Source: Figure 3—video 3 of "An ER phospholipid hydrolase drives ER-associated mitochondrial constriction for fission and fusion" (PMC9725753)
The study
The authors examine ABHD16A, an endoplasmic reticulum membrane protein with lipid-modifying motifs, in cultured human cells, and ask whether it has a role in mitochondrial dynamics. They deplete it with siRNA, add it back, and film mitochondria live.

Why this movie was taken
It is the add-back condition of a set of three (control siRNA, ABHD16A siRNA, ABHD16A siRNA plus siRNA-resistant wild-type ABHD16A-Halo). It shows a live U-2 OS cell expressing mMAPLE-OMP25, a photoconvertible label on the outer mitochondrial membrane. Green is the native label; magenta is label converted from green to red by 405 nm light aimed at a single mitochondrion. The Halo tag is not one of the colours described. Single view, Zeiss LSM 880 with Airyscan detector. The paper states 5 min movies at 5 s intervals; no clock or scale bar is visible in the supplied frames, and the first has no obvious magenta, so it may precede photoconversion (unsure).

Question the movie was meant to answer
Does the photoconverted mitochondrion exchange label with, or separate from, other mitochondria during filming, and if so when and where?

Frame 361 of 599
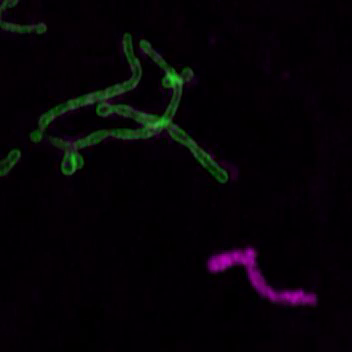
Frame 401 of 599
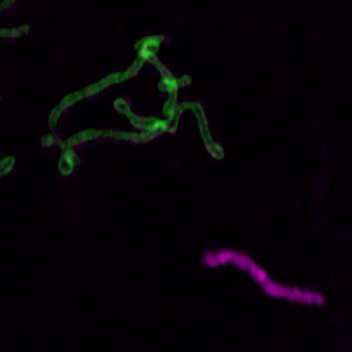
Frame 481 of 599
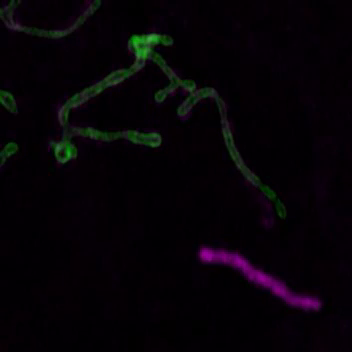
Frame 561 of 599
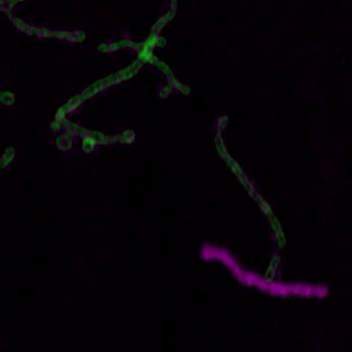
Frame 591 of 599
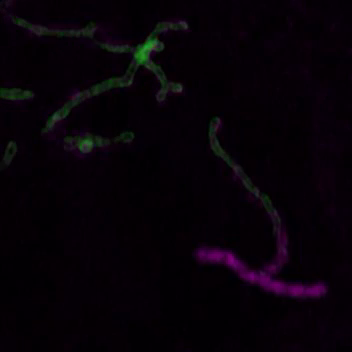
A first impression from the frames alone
Tip-to-side exchange with the native population, with label changing most over the stretch that had just gapped. Seen: native label gaps just behind the touching tip (561), is linked again (574), and by 591 the stretch from the junction to about the former gap carries strong converted label and little native label, fading beyond. Inference: the opening is recent and end-to-side. The fade begins near the earlier neck, so the neck may slow outer-membrane diffusion. Alternatively, the tip piece was cut off, fused with the converted tubule and stayed linked or refused with its parent.

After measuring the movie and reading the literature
Label spreads past an earlier gap after fusion
In one filmed event, a mitochondrion touches the side of a colour-converted one and fuses with it, and within about ten seconds the converted label has spread along it past the place where it had briefly looked broken, with no large step there.

What is missing comes first. No matrix, fission or fusion marker, z-stack or raw data exists for this event, so its mechanism is untested. It is one event in one movie, with two raw images after label transfer.

Near the end of the add-back movie a thin native mitochondrion reaches the side of the photoconverted one. Does converted label then stop where the native tubule had just looked broken?

Each raw image is repeated ten times. The tip touches from 551. At 561 the native label is interrupted 27-33 px behind the tip, about 1.2 um, but the red channel still carries tubule-level signal there, slightly displaced, so a cut is not established. At 571 the tubule is continuous and no red has entered. Red first appears in the tip at 581 and by 591 fills the lower part of the tubule. The order seen does not fit the first reader's alternative, in which a severed piece fused before rejoining its parent.

The coincidence with the gap fails. At 595 red is level across the gap and falls gradually around 46 px, while green recovers around 57 px. A step added at the gap is -3.5, within noise; a simulated complete barrier there was recovered in 95% of trials, though a partial step below about 15-20 grey levels would often be missed. One image earlier the fall sits near 20 px, beside the waist seen at 571. That step is borderline (24.2 against a noise limit of 24.4) and was picked after seeing it; a young diffusion front would lie there too. A brief or partial delay is not excluded.

The striking loss of native label is probably a property of the video. The published panel matched to this image shows native label down to the junction, and the control stalk keeps its green after fusion. Against a tidy account, green in the region falls by 30% with no gain in the converted tubule, and total red varies too much for a mass balance.

Fusion remains the best reading. Red is continuous through the junction in the paper's intensity panel, and the control movie shows red falling and green rising in the converted tubule. Transfer is seen in one of the two other movies; the knockdown mitochondrion gains no green.

The paper prints this event as Figure 3C and counts 65 tip-to-middle among 83 add-back fusions. It omits the contact, gap and re-link images. Fission followed by refusion is common in cells. The event is documented and ordinary; the added claim about the gap is not supported.

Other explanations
A. The neck slows outer-membrane label. For: at 585 the red fall (about 20 px) lies by the 575 waist (17-20 px), with a borderline step of 24.2 against a null limit of 24.4. Against: a young diffusion front sits at such a distance anyway; linear, erfc and sigmoid fits are equal at 585 (AIC 57.1, 57.6, 57.8); at 595 no step at 20 or 30 px. A complete lasting barrier is excluded; a partial or few-second one is not. About 10%.
B. The tip piece was cut off, fused, then rejoined its parent. Against: green is re-linked at 571-579 BEFORE red enters, so this order is not what is seen. A transient cut that rejoined before transfer remains possible (about 15%) and is compatible with the main explanation; red at gap level argues for dimming, thinning or a focus dip instead. No fission marker exists to decide.
C. A converted branch lying above or below. For: the converted tubule was branched at 321-361. Against: at 585 red is on the green outline of the tip, length is constant, the figure shows both labels in one tube. No z-stack exists to test it. About 5-8%.
D. Near-total loss of native label is a property of the video. For: figure against movie; siCTRL stalk keeps green 47-90. About 85% as the account of that part.

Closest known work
Nearest: PMC9725753 (source, opened). Same event, read as tip-to-middle fusion with label diffusion. Left as new: only the description of the unprinted images (contact, green gap, re-link) and a profile, which shows no large step.
PMC3359327 (opened): fission-then-fusion is the commonest paired sequence in HeLa cells (0.41), so a transient cut and rejoin would be ordinary; no outer-membrane label profile in the passages read.
PMC10783438 (opened): lateral diffusion barriers in budding-yeast mitochondria, in the outer membrane only under stress; different organism and site.
PMC3486901 (abstract only): tip-to-tip and tip-to-side as dominant reactions. PMC3981180 (abstract only): contiguous mitochondria without matrix exchange.
Abrisch et al. 2020, the cited method paper, could not be opened (id from memory, not in the collection), so it is unchecked.

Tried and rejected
Step at the old gap: rejected at 595 as a complete barrier, with a simulated barrier recovered in 95% of trials; partial steps under about 15-20 grey levels remain untestable, and 585 is too noisy for any partial step. Narrow sampling band as the cause of green loss: an 18 px band gave the same. Baseline red as the source of signal: 17 +/- 5 before fusion against 33-47 near the junction after. Mass balance: tried, inconclusive, as total red varies by about 15% and green is not conserved. Apparent persistence over 591-599: one raw frame. Tests that cannot be run: longer filming, raw unencoded data, z-stack, matrix tracer, DRP1 label. Traces were seeded by hand; the siCTRL trace runs round a loop and its native red is uneven, so it is qualitative. In siABHD16A, threshold segmentation was not checked frame by frame; its green fall includes bleaching. Checks failed and are not used.

